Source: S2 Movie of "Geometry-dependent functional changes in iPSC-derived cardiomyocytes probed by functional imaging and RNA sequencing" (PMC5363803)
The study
The authors grow cardiomyocytes derived from human induced pluripotent stem cells (iCell cardiomyocytes) on patterned fibronectin islands of different sizes and shapes on soft polyacrylamide, with cell-repelling gel between islands. They record voltage and calcium optically to ask whether island geometry affects how the cells function.

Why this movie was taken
It is an example of the calcium recordings, here from square islands with 250 µm edges, many imaged at once in one field. Cells carry a lentiviral fusion reporter, CaViar (voltage indicator QuasAr2 plus calcium indicator GCaMP6f), added 10 days after plating; imaging was about 14 days after plating, at 37°C. This movie shows the GCaMP6f channel only, in greyscale (brighter when calcium rises). No pacing is described for it. Single panel, wide-field fluorescence with a 2x objective; the usual field is about 1.2 x 3.3 mm. Calcium recordings were 2000 frames at 10 ms exposure (20 s); the file has 2000 frames but only about 500 distinct, so its playback timing is unsure. No clock or scale bar is printed.

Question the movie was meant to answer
Does the calcium signal in the islands change over time, and how do the islands compare with one another?

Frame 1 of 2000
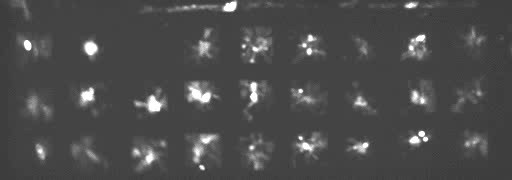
Each fibronectin square holds a small patch of human iPSC-derived cardiomyocytes, which the cell-repelling gel separates from its neighbours. Such cells commonly beat without pacing: an action potential opens L-type calcium channels, the entering calcium triggers more release from the sarcoplasmic reticulum through ryanodine receptors, and the myofilaments contract before SERCA and sodium-calcium exchange clear the calcium. Gap junctions normally spread excitation through connected cells, so a well-coupled island should flash as one unit, while separate islands should keep their own rhythms. GCaMP6f reports each rise, somewhat smoothed by its own kinetics, and the recording tests whether and how regularly each island cycles.

At this moment the reporter is visible in 26 of the 27 grid positions, with dark gel between them, so the islands look physically separate. Some cell groups spread signal to the square's edges, as in the fifth island of the top row; others show only a branched cluster or a few compact bodies. The dim areas may hold untransduced cells or none. The brightest rounded bodies are probably piled-up, strongly expressing or calcium-overloaded cells. One frame cannot separate calcium from expression and thickness, so which islands are mid-transient or at rest remains unknown; only changes over time will tell.

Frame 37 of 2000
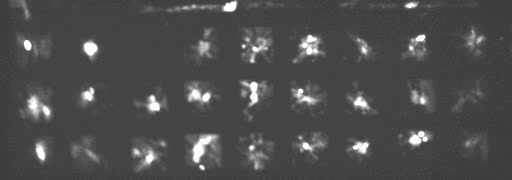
The islands are cycling calcium at many different phases, as expected if the gel blocks electrical coupling and each patch has its own pacemaking cells. The fourth and fifth islands of the bottom row rise early; the fifth then fades while the fourth stays high. The first island of the middle row follows, then the sixth and seventh of the top row, and last the sixth and seventh of the middle row. Meanwhile the second and third islands of the middle row decline throughout, and the fourth peaks within the first ten frames and then falls, so all three had fired just before the recording began.

Cells across an active island brighten nearly together, which suggests gap-junction coupling, though the sampling is too coarse to show a wave. Rises are abrupt and declines slower, fitting rapid release, then clearance by SERCA and sodium-calcium exchange, prolonged by GCaMP6f unbinding.

Some areas that looked dim at the start held resting cells. The compact body in the second top island also fires: its core is clipped at full brightness, but its bright area widens until about frame 20 and then shrinks, so this body cycles calcium and is not simply overloaded.

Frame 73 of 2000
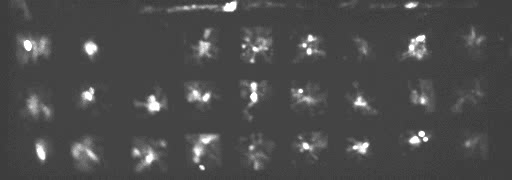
More islands take their turn, each with its own timing, which strengthens the case for separate pacemaking. The fourth top island fires first, then the first top island, then the eighth; the second island of the bottom row rises last, just as the interval ends. The sixth middle island finishes the rise it had begun and then fades, while the sixth and seventh top islands and the fourth bottom island relax without firing again, so their cycles outlast this interval.

In the sixth middle island, calcium climbs within about ten frames but takes most of the interval to fall, as expected when fast release is followed by slower SERCA and exchanger clearance, with GCaMP6f adding some lag.

In the sixth top island, the branched cells and all four rounded bodies dim together. The cores of three bodies look steady only because they saturate the image; their bright areas shrink in step with their neighbours. The rounded cells therefore probably belong to the same coupled group, and nothing here marks them as overloaded or uncoupled.

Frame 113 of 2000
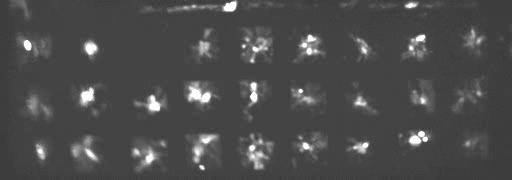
Several islands now fire a second recorded transient, so this is repeated spontaneous beating, and their intervals differ. The fifth bottom island, which fired early and then relaxed, stays at rest until it lights up about halfway through this interval, some 92 frames after its first beat. Its neighbour, the fourth bottom island, also rose early but does not fire again, so its cycle is longer. That makes a shared pacemaker unlikely, and probably reflects differences in pacemaker current or cell composition between patches of the same size.

The middle-row islands that were declining at the start fire again: the third first, then the second and fourth together about 17 frames later. The ninth middle island fires close to the third, and the seventh top island fires again close to the fifth bottom one; such overlap is expected by chance among independent rhythms.

In the fifth bottom island, branched cells and rounded body rise together, supporting gap-junction coupling. The fourth middle island climbs as fast as the others, in about ten frames, so release and recruitment there look no slower.

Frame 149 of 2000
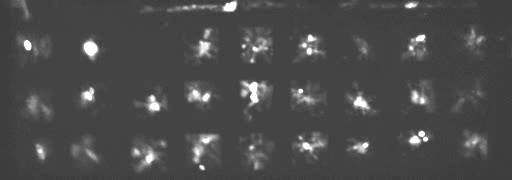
Islands that once fired nearly together now separate, good evidence that their pacemakers are uncoupled. The sixth and seventh middle islands rose within two or three frames of each other early in the recording; now the sixth fires about 22 frames ahead and is already well into its decline when the seventh fires. The sixth top island has also fired again, about 14 frames after its former partner, the seventh top.

The sixth middle island rises quickly and decays over several samples, repeating the release-then-clearance pattern. The sixth bottom island rises almost as fast, in about 11 frames, and starts to fall before the interval ends, so its release and recruitment look ordinary. The fourth top and eighth middle islands also rise, while the ninth bottom island climbs more slowly, with cells along one margin lagging the rest, perhaps because weak coupling recruits them late.

In the fifth middle island, cells flanking the rounded bodies light up together, but the lower strand barely changes, suggesting incomplete coupling or non-cardiomyocytes there.

The compact body in the second top island fires its second beat late in this interval, again seen as a widening of its saturated core.

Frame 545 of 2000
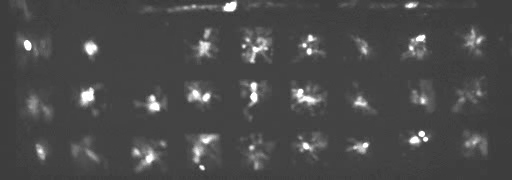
Most islands have kept beating on their own clocks through many cycles, and their transients keep nearly full height, so SERCA and sodium-calcium exchange are probably restoring low calcium and stores between beats. The fourth bottom island is the exception: after beats about 150 to 180 frames apart it falls silent from frame 333 to the end of this interval. The second top island is also quiet after frame 411. These patches stay at low calcium while silent, so the beat itself seems not to start, probably through pacemaker failure or exit block rather than failed clearance.

Rates differ among squares of the same size. The seventh top island repeats soonest, every 72 frames or so, the fourth top and sixth middle about every 80 to 85, the fifth bottom about every 100, and the first bottom only every 180. Pacemaker current, cell number or maturity could each set these rates. The sixth and seventh middle islands brighten together again, but the sixth refires first, as expected when uncoupled rhythms drift past each other.

Within islands, activation patterns persist. The sixth middle island's rounded cells and branched strand rise together, while the fifth middle island's lower strand again barely responds.

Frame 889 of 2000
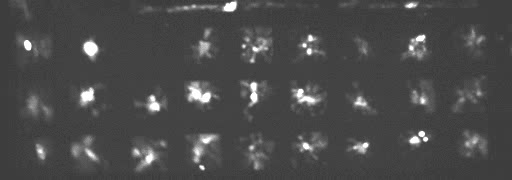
The islands still beat independently, with no clear loss of amplitude, so each patch keeps its own pacing and clears calcium enough to fire again. The fourth bottom island, silent since frame 333, resumes near 594 with a full transient, so its calcium stores had survived the pause; the second top island restarts at the same time. The fifth top island in turn waits 135 frames for one beat instead of its usual 80 or so. Occasional long gaps are therefore a property of some patches and not others.

The fourth middle and fourth bottom islands rise together, but only the middle one refires by the end, again arguing against a shared pacemaker. The seventh top island repeats soonest, then the sixth top and third middle, the fifth middle later, and the second top later still, so squares of one size keep very different rates. Cell content could matter.

Within an island, successive beats look alike. The fifth middle island lights its rounded bodies and flanking cells together while its lower strand barely responds, suggesting a stable, poorly coupled or non-cardiomyocyte region. In the fourth bottom island, normally dim cells rise with the bright band, so dimness there is probably low expression or thinner tissue.

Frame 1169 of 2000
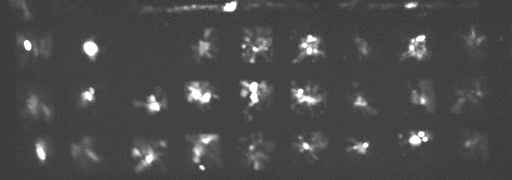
The islands continue to fire full transients and relax between them, so pacemaking and calcium clearance remain intact with no visible rundown. The fourth, fifth and sixth middle islands now rise together twice in succession. Because the fifth was at rest in the previous frame while its two neighbours were bright, probably they have similar intrinsic rates that have drifted into phase, though mechanical or weak electrical coupling cannot be excluded by timing alone. The fourth bottom island joins their first beat but not their second, and the sixth top island refires sooner, so no field-wide pacemaker is driving them.

Recovery also differs: the sixth middle island is nearly at rest one sample after its first peak, whereas the first bottom island stays high for three samples. Longer action potentials or slower SERCA and exchanger clearance could explain this. The fifth middle island's flanking cells again follow its rounded bodies while the lower strand barely responds, so that conduction or cell-type boundary is stable.

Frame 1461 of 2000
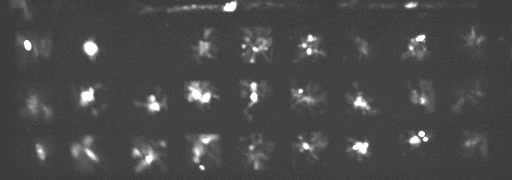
Most islands keep spontaneous beats, but the fourth bottom island pauses again: it stays at low calcium until frame 1365, about 300 frames after its previous beat, roughly twice its usual interval. It then fires a full transient, with band and dim cells together, so release capacity is intact and the failure is probably in starting or conducting the beat.

The fourth, fifth and sixth middle islands, which fired in phase earlier, have now separated. The fifth fires near 1277 and 1390; the sixth fires in between and repeats soonest; the fourth fires after the sixth. This makes chance alignment of independent pacemakers the likelier reading of the earlier synchrony, and argues against stable mechanical or electrical coupling. The third middle and fifth bottom islands have come close to the fifth middle instead, within about 20 frames at its first beat and 4 at its second, so similar rates have probably overlapped.

Transient shape also stays island-specific. The fourth bottom island stays above half height for about 39 frames and the sixth middle for about 26. Longer action potentials or slower SERCA and exchanger clearance could prolong it. The fifth middle island's lower strand remains nearly unresponsive.

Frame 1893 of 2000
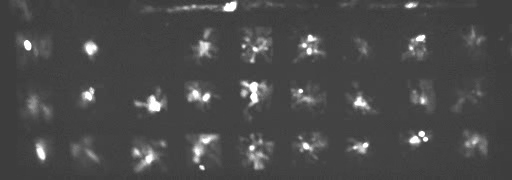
The islands still beat spontaneously late in the recording and recover between beats, so calcium release and clearance by SERCA and sodium-calcium exchange show no obvious rundown. Their clocks remain separate: the seventh top island repeats soonest, the sixth middle about every 85 frames, the fourth middle about every 97, and the fifth middle has slowed to 130 or more. The fourth bottom island, after its long pause, beats at nearly even intervals of about 147 frames.

The third middle and fifth bottom islands now fire within about two frames of each other for several beats, but their former partner, the fifth middle island, drops out of step and meets them again only near frame 1870. That fits drifting, similar rhythms better than coupling, since gel also separates the remaining pair.

The fourth bottom island rises in about 13 frames, beat after beat, slightly slower than the 9 to 11 of most islands. Its decay is prolonged, as is the first bottom island's, suggesting longer action potentials or slower clearance. The fifth middle island's lower strand still barely responds.

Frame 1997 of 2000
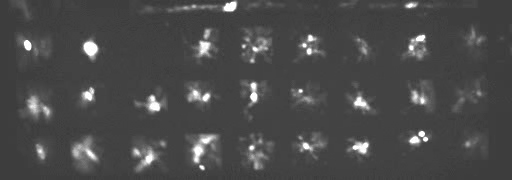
The islands end the recording still beating on separate clocks, so spontaneous pacing, calcium release and clearance last throughout with no obvious rundown. The third middle and fifth bottom islands, which had risen together repeatedly, now come apart: the third middle fires one sampling step before the fifth bottom. This supports the view that their earlier synchrony was drifting overlap of similar rhythms. The fourth and sixth middle islands peak together again, while the fifth between them relaxes and stays at rest, so a wave passing through it is unlikely.

The seventh top island fires twice, whereas the second and fourth bottom islands rise only at the end. Same-sized squares therefore keep different rates, probably reflecting pacemaker currents, cell number or maturity. Decay differs too: the sixth middle island is near rest two samples after its peak, but the first middle stays raised for three, perhaps through longer action potentials or slower SERCA and exchanger clearance.

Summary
Nearly every fibronectin square holds a patch of cardiomyocytes that paces itself. An action potential normally opens L-type channels, ryanodine receptors release stored calcium, and SERCA and sodium-calcium exchange then clear it; GCaMP6f reports the result. Signal appears in 26 of 27 positions and 25 of these beat; the third bottom island shows no transient. Islands fire at different phases throughout, and coincidences break up: the fourth to sixth middle islands fire together near frames 1065 and 1160 and have separated by 1277.

The first middle island fires 14 times, from about frame 13 to frame 1951, roughly every 149 frames: about 1.5 s, or 40 beats per minute, if the 10 ms exposure applies. Across most of an active island, cells reach half height within one or two sampled images of each other, consistent with gap-junction coupling. Rises take about 9 to 15 frames and falls are slower. Amplitudes end within about 13% of their starting values in all islands, so release and clearance persist without obvious rundown.

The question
Yes, calcium changes over time: 25 islands show repeated transients, and islands of one size differ in phase, rate, regularity and duration. Typical intervals run from 72 frames (seventh top) to about 190 (second bottom), and time above half height from about 22 to 60 frames. Islands with longer intervals have longer transients (rank correlation 0.81), as would follow from longer action potentials or slower clearance, though the movie does not show which comes first. Some islands, such as the seventh and second bottom, keep time to about 2%; others skip. Over all 300 pairs, phase locking is scarcely more common than when each island's intervals are shuffled, so independent timing is well supported. The sixth top and eighth bottom islands stay within about 12 frames of each other throughout, but shared intervals near 87 frames explain that without coupling.

The movie answers this partly. Cycling and independent timing are clear, but absolute rates are unsure, bright bodies are clipped, and brightness also reflects expression and thickness. It cannot test geometry, having only one shape and size.

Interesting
1. The fourth bottom island drops out and recovers: its usual 142 to 180 frame interval stretches to 260 once and 305 once, with full transients afterwards. In the companion voltage recording of what appears to be the same field (S1 Movie) this island also has one long gap, so excitation itself probably fails to start or spread. Confidence is high for the pauses, low for the cause. Recording voltage and calcium together, with an HCN or T-type blocker, would test it.

2. Each island's rate seems to be its own: island rates rank almost identically in the voltage and calcium movies (rank correlation 0.93). Pacemaker current, cell number or coupling could set it. Counting cells per island and re-recording on another day would separate lasting from passing causes.

3. Within the first middle island, cells at one edge stay above half height for about 30 frames and the rest for 46 to 52, on every beat, although all rise together. The contrast holds between unclipped regions, so saturation is not the explanation. Slower clearance or longer action potentials could be. Decay maps beside the voltage channel would test it.

4. The fifth middle island's lower strand does not measurably respond in calcium, and its cells show no upward voltage deflection in S1 either, while neighbours fire. They are therefore probably not excited at all, being uncoupled or non-cardiomyocytes. The third bottom island differs: it shows fast, shrinking voltage oscillations in S1 but no calcium transients here. In other work 17% of isolated iCell cardiomyocytes did not beat (PMC8699770), so quiet cells need not be another cell type. Staining for troponin and connexin 43, or pacing, would test this.

